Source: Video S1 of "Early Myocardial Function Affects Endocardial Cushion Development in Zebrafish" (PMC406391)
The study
The authors ask whether the working of the heart muscle matters for later steps of heart formation, in particular the endocardial cushions, tissue swellings that contribute to the heart valves. They use zebrafish mutants and drugs that alter heart function.

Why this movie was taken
It is part of the basic description of cardiofunk (cfk), a mutant found in a genetic screen (allele s11). It compares live wild-type and cfk−/− embryos at 72 hours postfertilization (hpf). The images appear to be ordinary transmitted-light colour views with no fluorescent marker; the caption names no stain. One view is shown at a time, not side by side: the first frame is labelled "wild type, 72 hpf" and the last "cardiofunk, 72 hpf". Where the clips change, and whether magnification changes, is not stated. There is no printed clock or scale bar; frame interval and playback speed are not given.

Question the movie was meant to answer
How do the heart and the movement of blood in cfk−/− embryos compare with wild type at 72 hpf?

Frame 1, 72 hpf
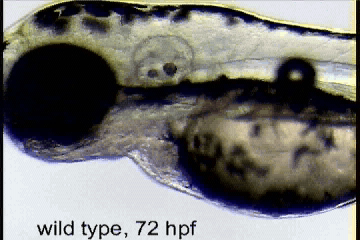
The zebrafish heart at this age is a two-chambered pump: blood returning over the yolk enters the atrium, passes through the atrioventricular canal into the ventricle, and leaves through the outflow tract toward the gill arches. The myocardium drives each beat, while the endocardium lines the lumen. In other zebrafish work, endocardial cells at the canal form cushions that later contribute to valves and limit backflow. The experiment asks whether that step depends on a working heart muscle, and this wild-type embryo sets the standard for judging *cardiofunk*.

The embryo looks healthy at 72 hpf, seen from the side with a fully pigmented eye, an ear vesicle holding two otoliths, and melanophores along the back and over a still large yolk. Its heart lies in the shallow space between the lower jaw and the yolk. The pericardial wall runs close along the ventral body without ballooning, so fluid is not accumulating there, as would be expected if circulation is adequate. The chambers are hard to separate in this unstained tissue, where contrast comes mainly from pigment and refraction. One still frame cannot show contraction, blood flow or cushions; beating and flow have to be judged from the coming frames.

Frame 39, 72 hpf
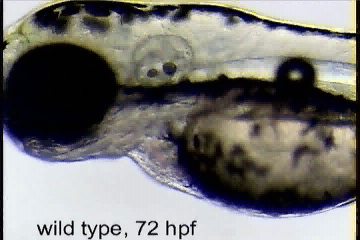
The wild-type heart is beating regularly and moving blood from a yolk-side region into a forward one. In each of three beats since the start, a patch tinted by haemoglobin in red cells begins small beside the yolk, enlarges forward and fills a round pool nearer the jaw, which then clears over several frames. Eye, otoliths and yolk stay essentially still, so the change comes from the heart. The order fits an atrium priming the ventricle, each chamber squeezing as calcium released in its muscle cells lets myosin pull on actin. In the current frame the forward pool is partly filled and emptying.

The fillings recur every 11 to 12 movie frames; without a known frame interval this gives rhythm but not beats per minute. The opening frame carries almost no colour because of compression, so its missing tint does not mean an empty heart. Chamber walls overlap and backflow cannot be excluded. The pericardial wall stays close to the body, which fits a pump that keeps pace with venous return. This is the benchmark for *cardiofunk*.

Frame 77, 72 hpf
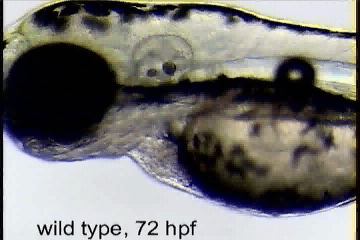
The wild-type heart completes three more beats at the same spacing, 11 to 12 movie frames apart, so this is rhythmic pumping. In each, the haemoglobin tint fills a round forward pool, fades there while a small trace remains beside the yolk, and then spreads forward again. In the current frame the forward pool is nearly clear and about to refill, so the chamber there, probably the ventricle, loses most of its visible red cells when it squeezes. That does not mean the whole heart empties, because the yolk-side trace probably marks the atrium receiving the next load. In other zebrafish work, excitation starts at the inflow end and crosses the atrium before the ventricle (PMC2430899), so the chambers contract in order.

A brownish band along the front of the yolk stays steady while the heart's tint comes and goes. It is probably blood in the vein that feeds the atrium, though pigment could contribute. The pericardium remains compact, so the wild-type standard is regular filling and clearing in an undistended sac.

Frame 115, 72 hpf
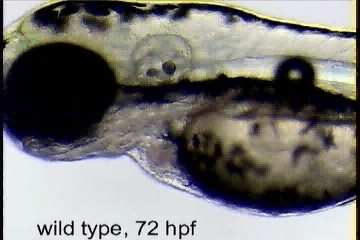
The wild-type heart keeps the same beat, and blood takes a consistent path through two regions. In the three full beats of this interval, tint gathers beside the yolk, enlarges forward and becomes a round pool nearer the jaw, which then fades as the yolk-side trace returns. The current frame catches the pool at its fullest. This order fits an atrium near the yolk loading a ventricle ahead of it. In other zebrafish work, conduction slows strongly at the atrioventricular canal by 36–48 hpf (PMC2430899), giving the atrium time to empty before the ventricle contracts.

The forward region stays more than half filled for roughly half of each beat and clears over several frames rather than at once. Some red cells are therefore visible somewhere in most phases, even though the forward chamber itself pales each time. Part of the atrium may be hidden by the dark yolk edge, so ejected volume and backflow cannot be measured. The pericardial outline stays compact, consistent with output matching venous return.

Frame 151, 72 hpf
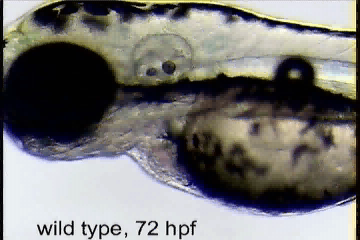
The wild-type heart keeps up its rhythm through three more beats, spaced 11 to 12 movie frames apart as before. Each time, the forward round pool of red cells fades while a small tinted patch shows against the yolk; that patch then spreads forward and the pool returns in nearly the same spot. The two sites lie out of step, which supports two chambers taking turns: the forward one is probably the ventricle, and the yolk-side patch the visible part of the atrium. In the current frame the ventricle is just past its fullest and starting to empty.

The pool's different shapes follow the phase of the beat, and the steady spacing argues against an irregular rhythm. Each refill needs venous return, so blood is probably still circulating, although no vessel is resolved well enough to follow single cells. The pericardium stays compact, leaving a clear benchmark for *cardiofunk*: regular, alternating filling in a heart that leaves little fluid around it.

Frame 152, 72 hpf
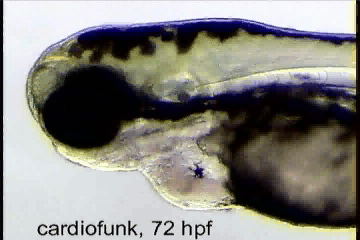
The *cardiofunk* embryo now replaces the wild type, so this is a comparison between two animals, not a change within one. Its pericardial sac bulges below the body, where the wild-type wall lay close. The tinted heart spans much of the sac and reaches back to the yolk edge, with clear space mainly above it, toward the head floor, and along the outer wall. That pattern fits pericardial oedema, although an enlarged heart could help stretch the sac. A weak pump is the likely cause, since poor forward output would raise venous pressure; faulty water balance or leaky vessels could also swell the sac, so oedema alone does not prove weak contraction.

A diffuse haemoglobin tint toward the front of the sac, trailing back below the pericardial melanophore, suggests that red cells are in the heart, but a still cannot show whether they move. The pigmented eye, notochord and melanophores argue against a general developmental arrest. The eye looks smaller, but magnification may differ. Beating and cushion formation remain untested here; the swollen sac is the first visible departure from the wild-type benchmark.

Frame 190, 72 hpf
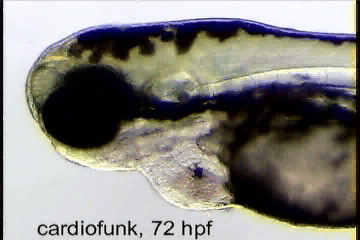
The *cardiofunk* heart is beating regularly, so the mutation has not silenced it. In each of three beats since the clip began, red cells sit for most of the cycle in a rounded, domed pool under the pericardial melanophore. They then move forward within two or three frames, briefly fill a region toward the jaw, and retreat as a band into the pool again. Head and yolk stay still, so the heart is moving this blood. The beats come 11 to 12 movie frames apart, as in the wild type, so if both clips share a frame interval the two hearts beat at nearly the same rate.

The pool is probably a distended atrium near the inflow and the forward region the ventricle. The pool looks pale in the current frame because it is early in refilling. As forward tint fades, the pool gains it, which fits blood sloshing back through the canal, although venous inflow could refill an atrium at the same moment. Excitation evidently still triggers each beat, so weak force or poor valve function more likely explains the unchanged oedema than a slow rhythm.

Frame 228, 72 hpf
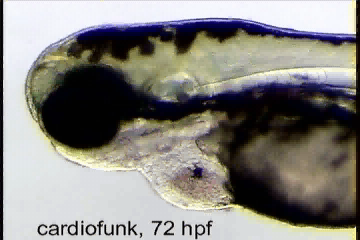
The *cardiofunk* heart completes three more beats, shifting its blood between two places, which fits two chambers filling in turn. Red cells leave the rounded pool under the pericardial melanophore, fill a region nearer the jaw for only about a quarter of the beat, then fall back through a band below the melanophore as the pool re-forms. In the wild type the forward region stayed filled for roughly half of each beat. While the pool is full, a faint domed edge arches around the melanophore, and it is lost in the forward phase. This is probably the wall of a filled atrium that then squeezes blood into the ventricle ahead. The current frame shows the full pool.

The tint retreats without a visible gap between the two sites, which fits regurgitation through the canal. Cushions are reported missing in this mutant (PMC406396), so a leak is expected, but atrial refilling from the vein during ventricular contraction could look similar. The forward region pales strongly each time; where its blood goes is the open question. The oedema is unchanged, so regular, ordered beating alone does not prevent fluid build-up here.

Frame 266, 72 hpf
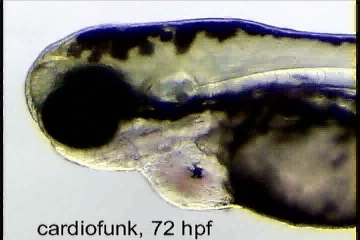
The *cardiofunk* heart keeps an even beat, with three complete forward shifts in this interval and a fourth starting in the current frame. Each time, red cells leave the domed pool under the melanophore, fill the region toward the jaw for about three frames, then return as a band to the pool, where they stay for most of the cycle. The evenly spaced shifts argue against pauses or dropped beats. The domed edge comes back with each full pool, which supports reading it as the wall of a filled atrium. The rapid return could be blood leaking back through the canal, or venous refilling while the ventricle ejects.

Published genetic work traces *cardiofunk* to a myocardial actin most closely related to sarcomeric actins, and the mutant protein assembles poorly into filaments in vitro (PMC406396). Faulty thin filaments could let excitation trigger each beat on time while myosin generates too little force, which would explain a normal-looking rhythm with poor transport. The oedema persists unchanged, so nothing here suggests the heart is catching up.

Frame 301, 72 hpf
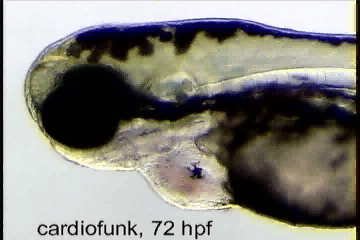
The *cardiofunk* heart alternates its blood between two sites to the end, which strengthens the case for two chambers filling in turn. Red cells lie forward of the melanophore, then gather into a domed pool beneath it, nearer the yolk, and this exchange repeats three times, ending forward again. Each time the pool forms, the forward region loses most of its tint, so that chamber, probably the ventricle, clears much of its visible blood. The domed edge returns with each pool, as expected if it is the filled atrium's wall.

The tint slides from the forward region through a continuous band into the pool within about three frames, then stays there for most of the beat. That fits much of the ventricle's blood returning through a canal without effective cushions, but ejection and venous inflow happening together are not excluded, and forward output remains unmeasured. The shifts still come every 11 to 12 frames, so rhythm and atrium-to-ventricle order appear preserved. The sac outline is unchanged, so the oedema still points to inadequate output, plausibly from weak actin-based force, valve leakage or both.

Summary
At 72 hpf, both embryos rely on a two-chambered heart. Venous blood fills the atrium, passes through the atrioventricular canal and is pushed on by the ventricle. All frames are at this one age, so times can only be given as clip order or movie frames.

In the first clip, the wild-type heart beats evenly, about once every 11.4 frames. Each beat starts with a small haemoglobin-tinted patch beside the yolk, which enlarges forward into a round pool, probably the ventricle, that then clears. The pericardium stays close to the body, consistent with output matching venous return.

In the second clip, the *cardiofunk* heart also beats evenly, about once every 11.5 frames, inside a swollen pericardial sac. Its red cells sit for most of each beat in a domed pool nearer the yolk, probably a distended atrium. They shift toward the jaw for about a quarter of the beat and slide back into the pool. The swelling is already present when the clip opens and does not visibly change.

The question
The movie answers much of it. If both clips share a frame interval, rates are almost equal, so a slow or irregular rhythm does not explain the mutant's oedema. What differs is how blood moves: the wild-type forward region stays filled for about half of each beat, the mutant's for about a quarter, and mutant blood returns to its yolk-side pool through a continuous band. That fits weak pumping with backflow, but ejection and venous refilling at the same moment could look similar.

Published work links the mutant to a myocardial, sarcomeric-like actin that assembles poorly, and reports that its endocardial cushions are missing (PMC406396). The authors' caption for a companion movie describes dilated, weakly contracting mutant hearts without circulation already at 36 hpf. Weak force is therefore a well-supported cause, though this movie does not measure it. Beats per minute, ejected volume and net flow cannot be read, cushions are not visible, and each genotype is represented by one embryo.

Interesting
1. Rhythm and atrium-to-ventricle order look preserved in *cardiofunk*, so excitation and force may be uncoupled. Confidence is moderate to high for rhythm if the clips share a frame interval, and moderate for weak force. Calcium imaging with high-speed wall tracking would separate the two.

2. The rounded pool under the melanophore may be an atrium distended by poor ventricular emptying or by blood leaking back where cushions are missing. Confidence is moderate. In other zebrafish work, wild-type hearts also show reversing flow before valves form (PMC2773122), so labelled red cells should be compared at matched stages, and restoring actin in one chamber would show which one fails.

3. The mutant's eye and ear look smaller, and its otoliths are less distinct. This could reflect mild delay or a secondary effect of poor circulation, but magnification or focus may differ. Confidence is low, also because zebrafish larvae can survive without a functional circulation (PMC5944013). Siblings should be measured at fixed magnification and compared with embryos whose heartbeat is blocked by *tnnt2a* knockdown.

